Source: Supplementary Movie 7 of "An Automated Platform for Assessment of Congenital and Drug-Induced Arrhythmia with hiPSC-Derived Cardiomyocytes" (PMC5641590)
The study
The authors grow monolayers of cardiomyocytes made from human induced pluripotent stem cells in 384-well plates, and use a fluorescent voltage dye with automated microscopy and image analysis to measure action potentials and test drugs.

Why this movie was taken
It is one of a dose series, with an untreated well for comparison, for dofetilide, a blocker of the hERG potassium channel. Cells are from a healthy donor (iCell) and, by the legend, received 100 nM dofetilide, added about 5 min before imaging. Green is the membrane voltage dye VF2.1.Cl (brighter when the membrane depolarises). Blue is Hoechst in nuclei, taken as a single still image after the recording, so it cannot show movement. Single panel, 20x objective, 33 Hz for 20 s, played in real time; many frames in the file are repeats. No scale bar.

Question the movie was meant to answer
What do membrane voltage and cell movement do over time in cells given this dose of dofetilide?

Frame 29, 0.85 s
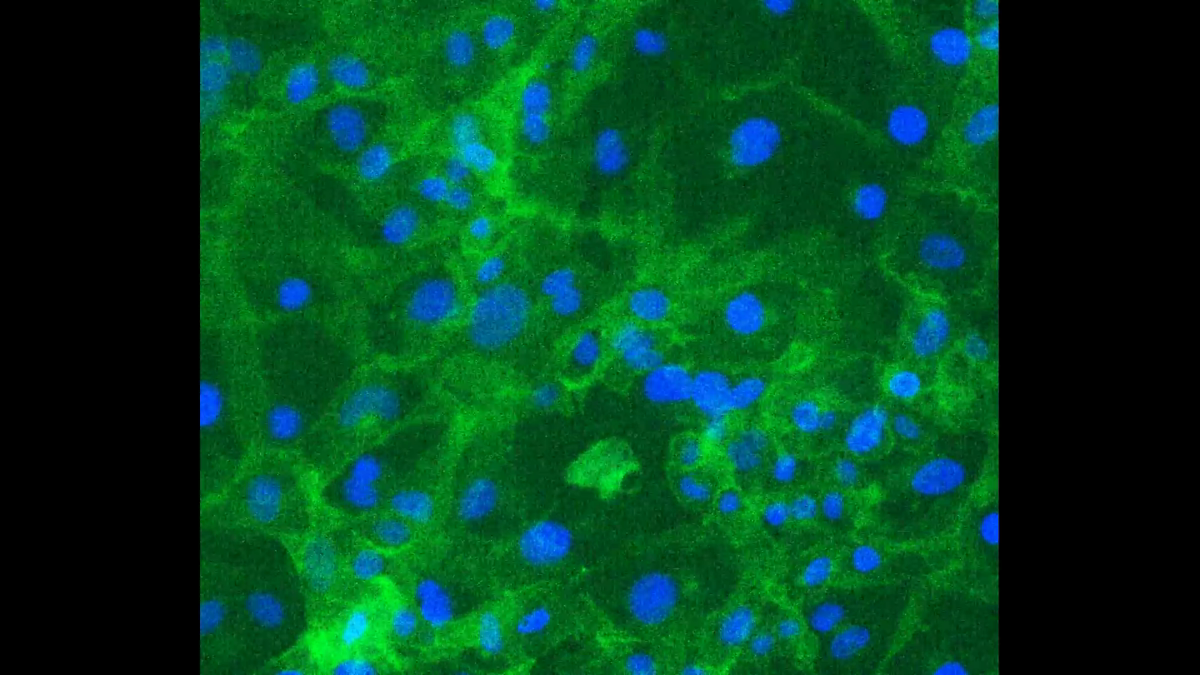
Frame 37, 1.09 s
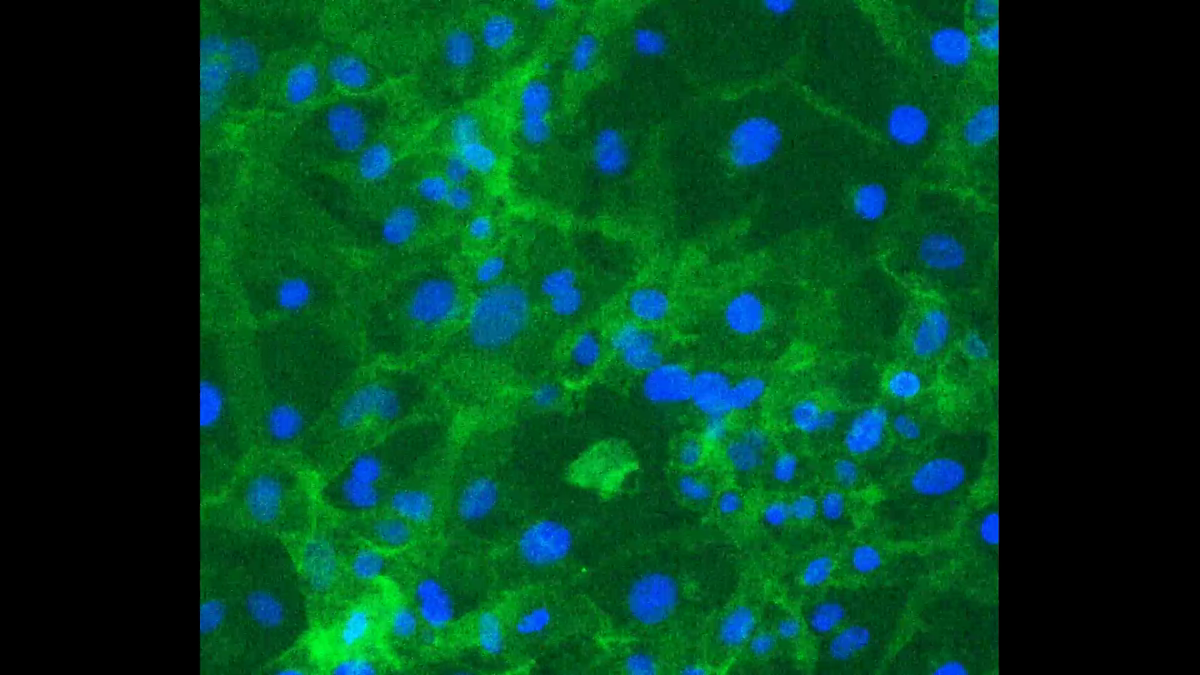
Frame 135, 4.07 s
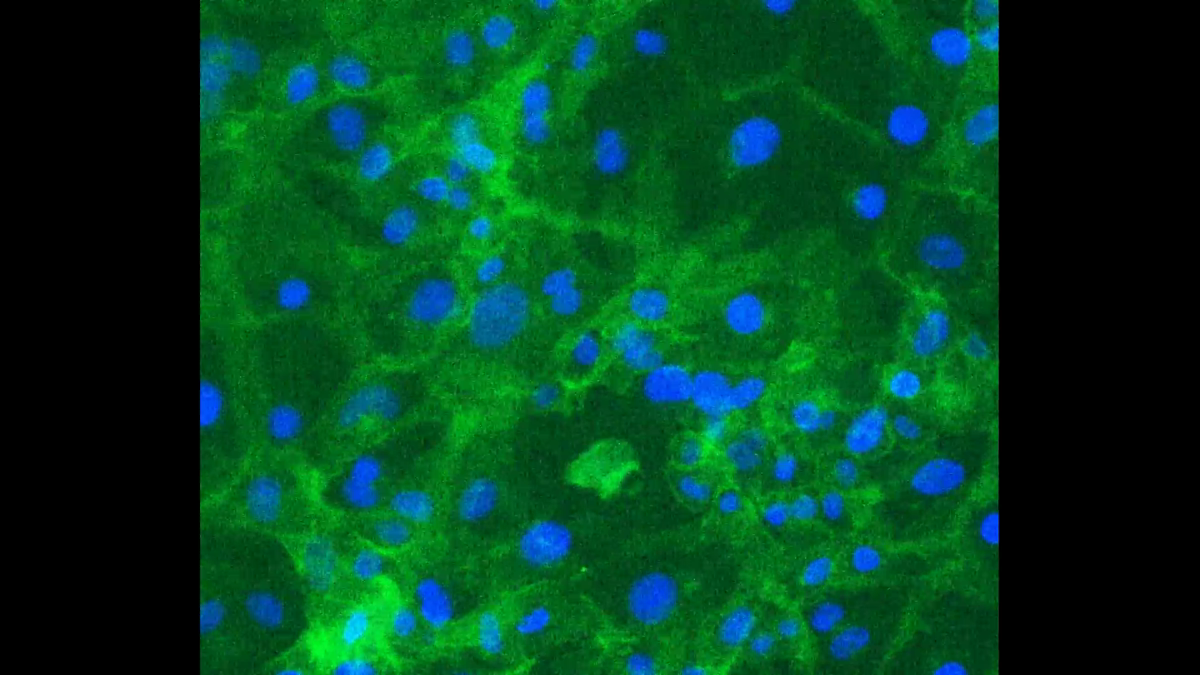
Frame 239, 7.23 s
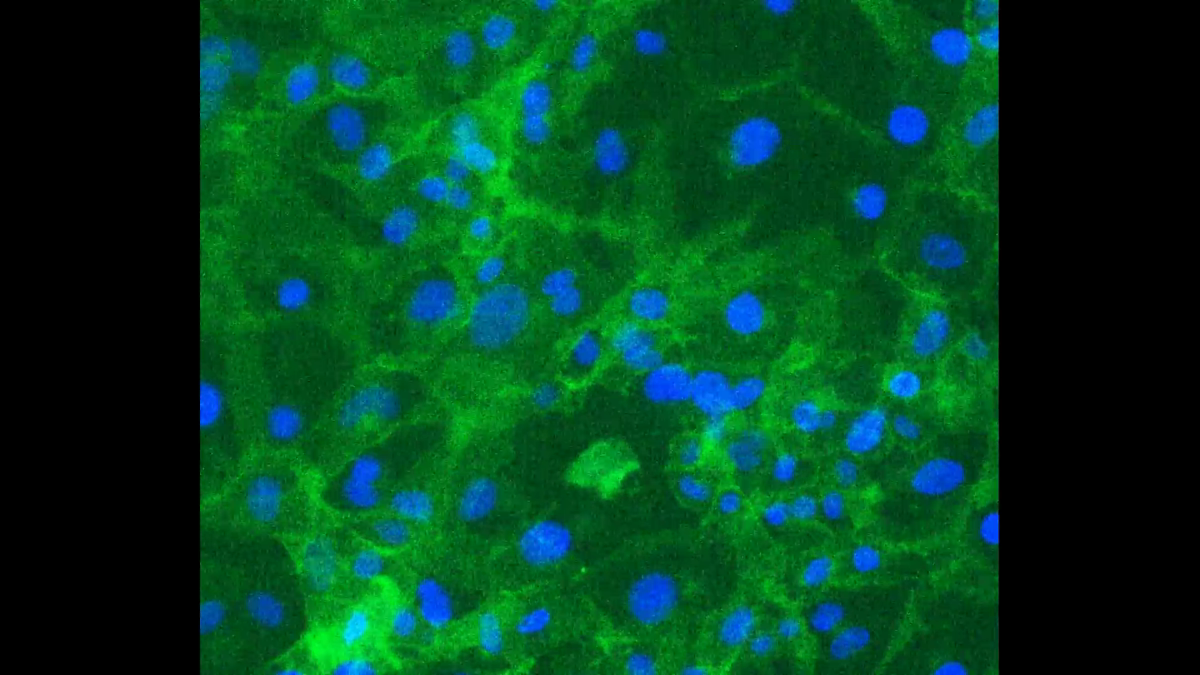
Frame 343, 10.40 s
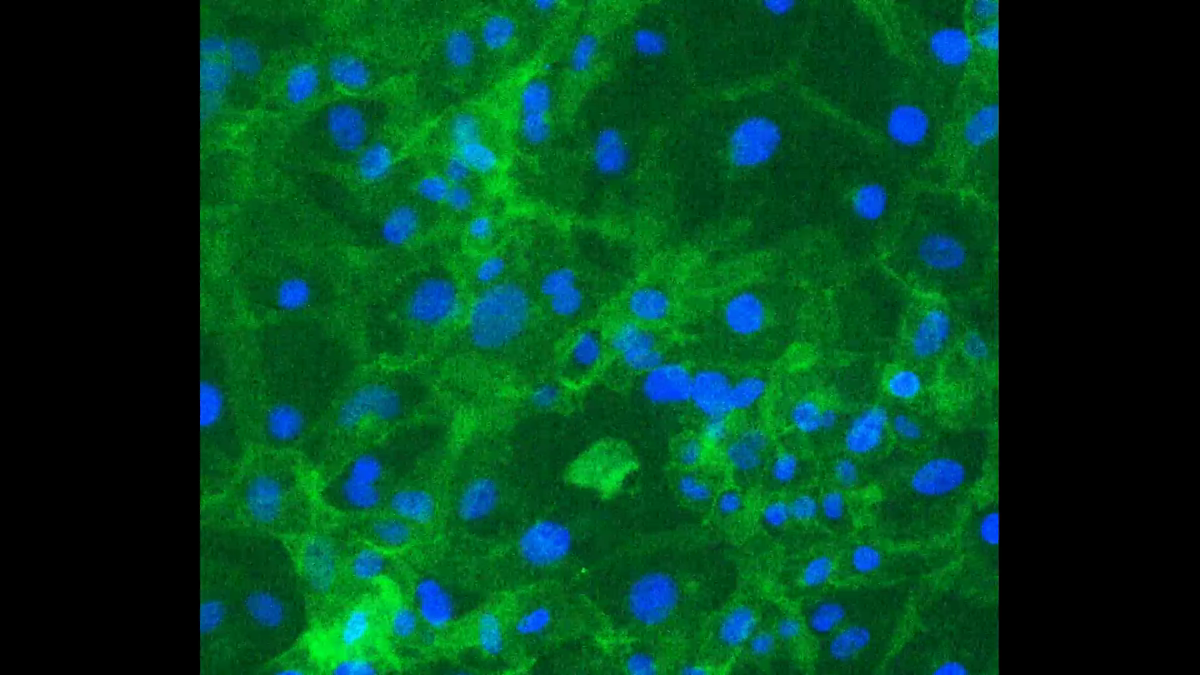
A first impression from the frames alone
Rhythm is irregular at the intermediate dose but clock-like at the highest dose. Here 30 intervals span 0.73 to 19.73 s, a mean of 0.633 s, with no dropped cycle and no full-size action potential. Per the notes, 3.7 nM gives long plateaus carrying oscillations and 11 nM mixes small oscillations irregularly with larger upstrokes. Inference: hERG block may move the coupled sheet from full action potentials, through a mixed-mode regime, into a stable small-amplitude limit cycle. Regularity would then not fall steadily with dose, and a purely rate- or irregularity-based arrhythmia score could misjudge the highest dose. Each dose is a separate well, so the trend is only suggestive.

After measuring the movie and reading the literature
Top dofetilide dose beats fast, small and steady
In the one filmed well at the highest dofetilide dose, heart cells beat fast, weakly and as evenly as an untreated well while lower-dose wells were irregular, a pattern the source paper already plots for this drug and, on a second microscope, for a related one.

Not tested: same-well titration, reversal, replicate 100 nM movies and calibrated voltage. One well per dose was filmed, so the cause and any bifurcation stay inferences.

Dofetilide blocks the hERG current that repolarises these heart cells. The first reader saw a disorderly rhythm at an intermediate dose and a clock-like one at the highest. The pixels confirm it. The single 100 nM movie has 31 beats; 30 intervals average 0.632 s, range 0.617-0.652 s, no more variable than a simulated clock with the measured noise. All 168 tiles share the rhythm, nearly in phase. The swing is about 5% against 15% untreated, and movement is close to noise. Without picking peaks, autocorrelation is 0.98 untreated, 0.55 at 3.7 nM, 0.39 at 11 nM and 0.99 at 100 nM. The untreated rhythm is equally even but slow, 1.63 s.

The authors already plot this. Fig 3A shows irregular mixed spikes, then two rows of even, small, fast oscillations. Supplementary Fig 3c shows irregular then even beating with E-4031 on another microscope. The text describes rapid subthreshold action potentials without contraction, likened to tachyarrhythmia or fibrillation. I found no statement that evenness returns.

Several results limit the wider reading. E-4031 and sotalol in Fig 3B,C never reach the even state, so 2 of 4 hERG-blocker series show it. In Supplementary Fig 3c the even spikes are nearly full height, so small size is not general. Small cycles have medians of 0.546 s (n=5), 0.668 s (n=14) and 0.632 s with rising dose: similar, as the reader predicted, but not smoothly ordered.

The likely biology is known. Strong hERG block depolarises such cells and one reported cluster beat faster, though 13 of 21 became inexcitable and the model's oscillations decay (PMC3396384). A hERG toxin gives fast, but polymorphic, sheet rhythms (PMC7582727). Early afterdepolarisations have been modelled as mixed-mode oscillations (PMC6312222). A fast source outside the field remains possible.

The scoring warning is mostly wrong: rate more than doubles, and the EAD detector flags all three highest doses. APD75, back near the control colour, is what misleads.

The text calls Movie 6 33 nM and the legend 11 nM; the figure favours the legend, without an exact match.

The observation is real and ordinary for this paper; what is left as new is the number put on evenness.

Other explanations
1. Well-to-well variation, not dose: about 8%. Same order in 2 series on two instruments argues against it; one movie per dose cannot exclude it.
2. Fast source or re-entry outside the field driving the sheet: about 17%. Lags -8 to +26 ms show no rotor inside the field; the rest of the well is unseen.
3. Imaging artefact (flicker, repeated frames): under 2%. Other wells have other rhythms; waveform is asymmetric.
4. Motion rather than voltage: under 3%. Displacement median 0.85 px, correlation with brightness 0.10, against 3.15 px and 0.81 untreated.
5. Dose label: text calls Movie 6 33 nM, legend 11 nM. By position, Fig 3A row 6 (11 nM) is irregular and row 7 (33 nM) regular, favouring the legend, but Movie 6 does not match row 6 peak for peak. If the text were right, a 33 nM well would be irregular while the plotted one is regular. Movie 7's 0.63 s fits row 8 (about 0.65 s by eye) better than row 7 (about 0.80 s).

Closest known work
PMC5641590 (source, opened): nearest. Plots the irregular-to-regular sequence for dofetilide and E-4031. Left as new: only the regularity numbers and the remark that 'fibrillation' fits the 100 nM well poorly.
PMC3396384 (opened, passages): 5 uM E-4031, EADs in 8/21 clusters, depolarisation in 13/21, faster activity in one example; model oscillations at a depolarised level decay. No dose series or regularity measure.
PMC7582727 (opened, passages): 100 nM BeKm-1 raises monolayer field-potential frequency 0.2 to 0.7 Hz with tachyarrhythmia and polymorphic waveforms; same fast rhythm under saturating hERG block, but fibrillation-like rather than even, and single cells stop.
PMC6312222 (opened, passages): EADs as mixed-mode oscillations as potassium conductance falls; theory.
PMC5653750 (opened, passages): dofetilide and E-4031 series in iCell monolayers, EADs and alternans; no even fast rhythm in the passages read.
PMC7889062 (opened, passages): 100 nM E-4031 gives alternans, EADs and depolarised diastolic potential.
PMC5379775 (abstract only): period doubling towards chaotic EADs in models.

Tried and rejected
First tiling included the black side bars (empty tiles); redone. First clock simulation used too little noise; redone with measured noise, same conclusion. Rotor in the field: none seen. Period drift in Movie 7: none. Contraction at 100 nM: near noise. Movie 5 interval CV rejected as a rhythm measure; autocorrelation used. Smooth change of small-cycle period with dose: not found (0.546, 0.668, 0.632 s). Matching Movie 6 to Fig 3A row 6 peak by peak failed. Movies 2, 3 and 8 not used.

